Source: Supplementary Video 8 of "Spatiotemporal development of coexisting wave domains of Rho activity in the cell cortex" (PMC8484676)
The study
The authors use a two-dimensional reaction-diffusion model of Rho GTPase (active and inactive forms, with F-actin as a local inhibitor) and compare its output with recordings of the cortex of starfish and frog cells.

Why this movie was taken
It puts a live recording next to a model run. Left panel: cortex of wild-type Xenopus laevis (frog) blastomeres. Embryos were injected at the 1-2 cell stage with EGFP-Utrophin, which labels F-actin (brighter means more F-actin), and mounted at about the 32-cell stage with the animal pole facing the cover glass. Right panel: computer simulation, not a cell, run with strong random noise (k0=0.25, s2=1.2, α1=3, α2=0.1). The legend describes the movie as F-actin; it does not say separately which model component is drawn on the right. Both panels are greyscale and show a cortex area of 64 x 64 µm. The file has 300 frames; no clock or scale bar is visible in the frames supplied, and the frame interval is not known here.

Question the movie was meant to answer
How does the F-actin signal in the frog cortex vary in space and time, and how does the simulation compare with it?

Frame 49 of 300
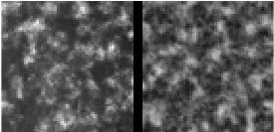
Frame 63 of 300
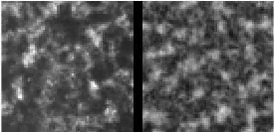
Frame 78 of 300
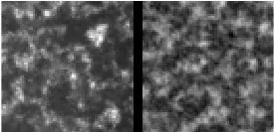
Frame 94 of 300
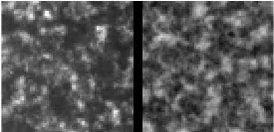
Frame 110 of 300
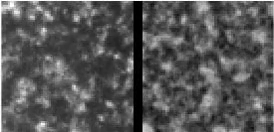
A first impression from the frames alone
A cortical gap stays F-actin-poor through many patch lifetimes while its margin fires repeatedly. The frames show a gap several µm wide staying nearly empty from about frame 37 to 230, while clusters form and collapse along its border and a strand crosses nearby. Earlier measurements put half-correlation time at only 17-20 frames. Known model logic: F-actin-dependent inhibition should decay once filaments are gone, so a lasting empty area needs something else. Inference: low GEF, high RhoGAP or a physical feature under the membrane may lower excitability. Cell curvature or loss of focus could mimic this near the right side.

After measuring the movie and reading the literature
A small, temporary actin-poor gap in frog cortex
In one frog embryo recording, one patch about 7 µm wide stays almost free of actin for some 200 frames while ordinary actin bursts come and go around it; it carried more actin before and partly refilled after, and although it outlasts most chance gaps (3 of 150 randomised movies match it once uneven brightness is removed), its cause cannot be told from this movie.

The frog blastomere cortex flickers with irregular F-actin patches. The first reader saw a hole right of centre that stayed empty for nearly 200 frames while its rim kept firing, and suggested that this piece of cortex is less excitable. The tests that would settle the cause (membrane marker, active Rho, z-stack, local stimulation, a second blastomere) cannot be run here.

The hole, one in one recording, is real in the pixels. A core of 42 µm² sits in the darkest 30% of the frame for at least 95% of frames 37-230; no other site exceeds 3.4 µm². Nothing within 2 µm of its centre rises above 79 grey levels, while patches 8-10 µm away reach 240. The pattern otherwise loses half its correlation in about 25 frames.

Parts of the claim weaken. The core was less dark at the start (mean rank 37%) and partly refills (34% at the end), though about half of it is still dark then. Its rim is ordinary: 0.8-0.9 events per site against about 1.0 elsewhere; a typical spot fires about once in this window and a fifth never fire. The right side is dimmer, and removing that slope cuts the dark area to 17 µm².

Is it more than chance? For the statistic closest to the claim, 0 of 150 randomised movies match before flattening and 3 of 150 after. Other flattened measures give 1, 3 and 10 of 60, and the no-event area gives 1 of 60 at one threshold but 14 of 60 at two others. So chance alone is strained but not excluded, and the site was picked by eye. The oocyte movie and the model panels show no comparable hole, but both have different rhythms.

The step from 'empty' to 'needs low GEF or high GAP' is not forced. Rare noisy firing plus uneven brightness is my leading reading (40%), lower local excitability next (30%), then focus or curvature (25%), which weak fine texture inside the gap allows and bright bursts nearby limit. Frames are contrast-normalised, so absolute actin is unknown.

The source passages I read do not mention the hole; they fit texture, kymographs and autocorrelation with uniform parameters. Figures S8-S10 could not be displayed. Quiet cortex beside active cortex is already known: 'dormant cortex' around wave patches in Ect2-expressing oocytes and wave-cleared zones around wounds. Verdict: a real, temporary, modestly unusual gap of untested cause; low interest without more recordings.

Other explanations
1. Locally lower tendency to fire (low GEF, high GAP, altered membrane), about 30%. For: persistence above the null; the spatially uniform model panel has no such gap. Against: ordinary on other measures; the gap partly fills; the model panel has a different rhythm (correlation negative at 40-60 frames), so its lack of gaps proves little. Not tested directly.

2. Focus, curvature or illumination, about 25%. For: the right side is dimmer, the 3% floor falls from 64 to 45 left to right; fine texture in the gap is weak (SD 2.2-3.0 against 4.5-5.7 in other dark areas, frames 100-160). Against as sole cause: bursts up to 240 grey levels 8-10 µm away, and relative fluctuation over the whole movie in the core is 0.81 against a median of 0.56, though that figure depends on an assumed background of 38.

3. An object between cortex and glass, or pigment or yolk displacing cortex, about 5%. Not testable; partial fill argues against a fixed object.

4. Drift, repeated frames or compression as the cause: not supported. Compression may smooth dim areas.

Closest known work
Nearest: PMC9206115 (passages read). Frog oocytes expressing Ect2 alone show wave patches 'surrounded by dormant cortex', and the Ect2/RGA-3/4 ratio sets excitability. Same: quiet beside active cortex. Differs: manipulated immature oocytes, Rho probe; no persistence measurement in the passages read. Left as new: only the size and duration of one quiet spot in an unperturbed blastomere.
PMC10918254 (opened): early frog embryo F-actin patches; waves temporarily cleared around wounds; wave amplitude and occupancy follow the cell cycle. Differs: clearing follows a wound and cortical flow; no wound is seen here.
PMC4849138 (Bement 2015, parent study): tried, not in the open collection.
PMC12324453 and PMC10659369: search summaries only, not opened.

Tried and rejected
A null that deletes the time-averaged component (0/60) is too strict; one that keeps it is circular, since it rebuilds the gap's persistence by construction. Both were replaced by a null whose zero-frequency power comes from neighbouring low frequencies. A first surrogate run returned nothing and a drift run failed; both were redone. Margin as a preferred firing site: rejected. My earlier wording that the gap is 'largely refilled' late was wrong: about half the core is still dark. Refilling with a change of texture scale: not found; half-width stays 5-6 px, while skew falls from 1.45 to 0.67.

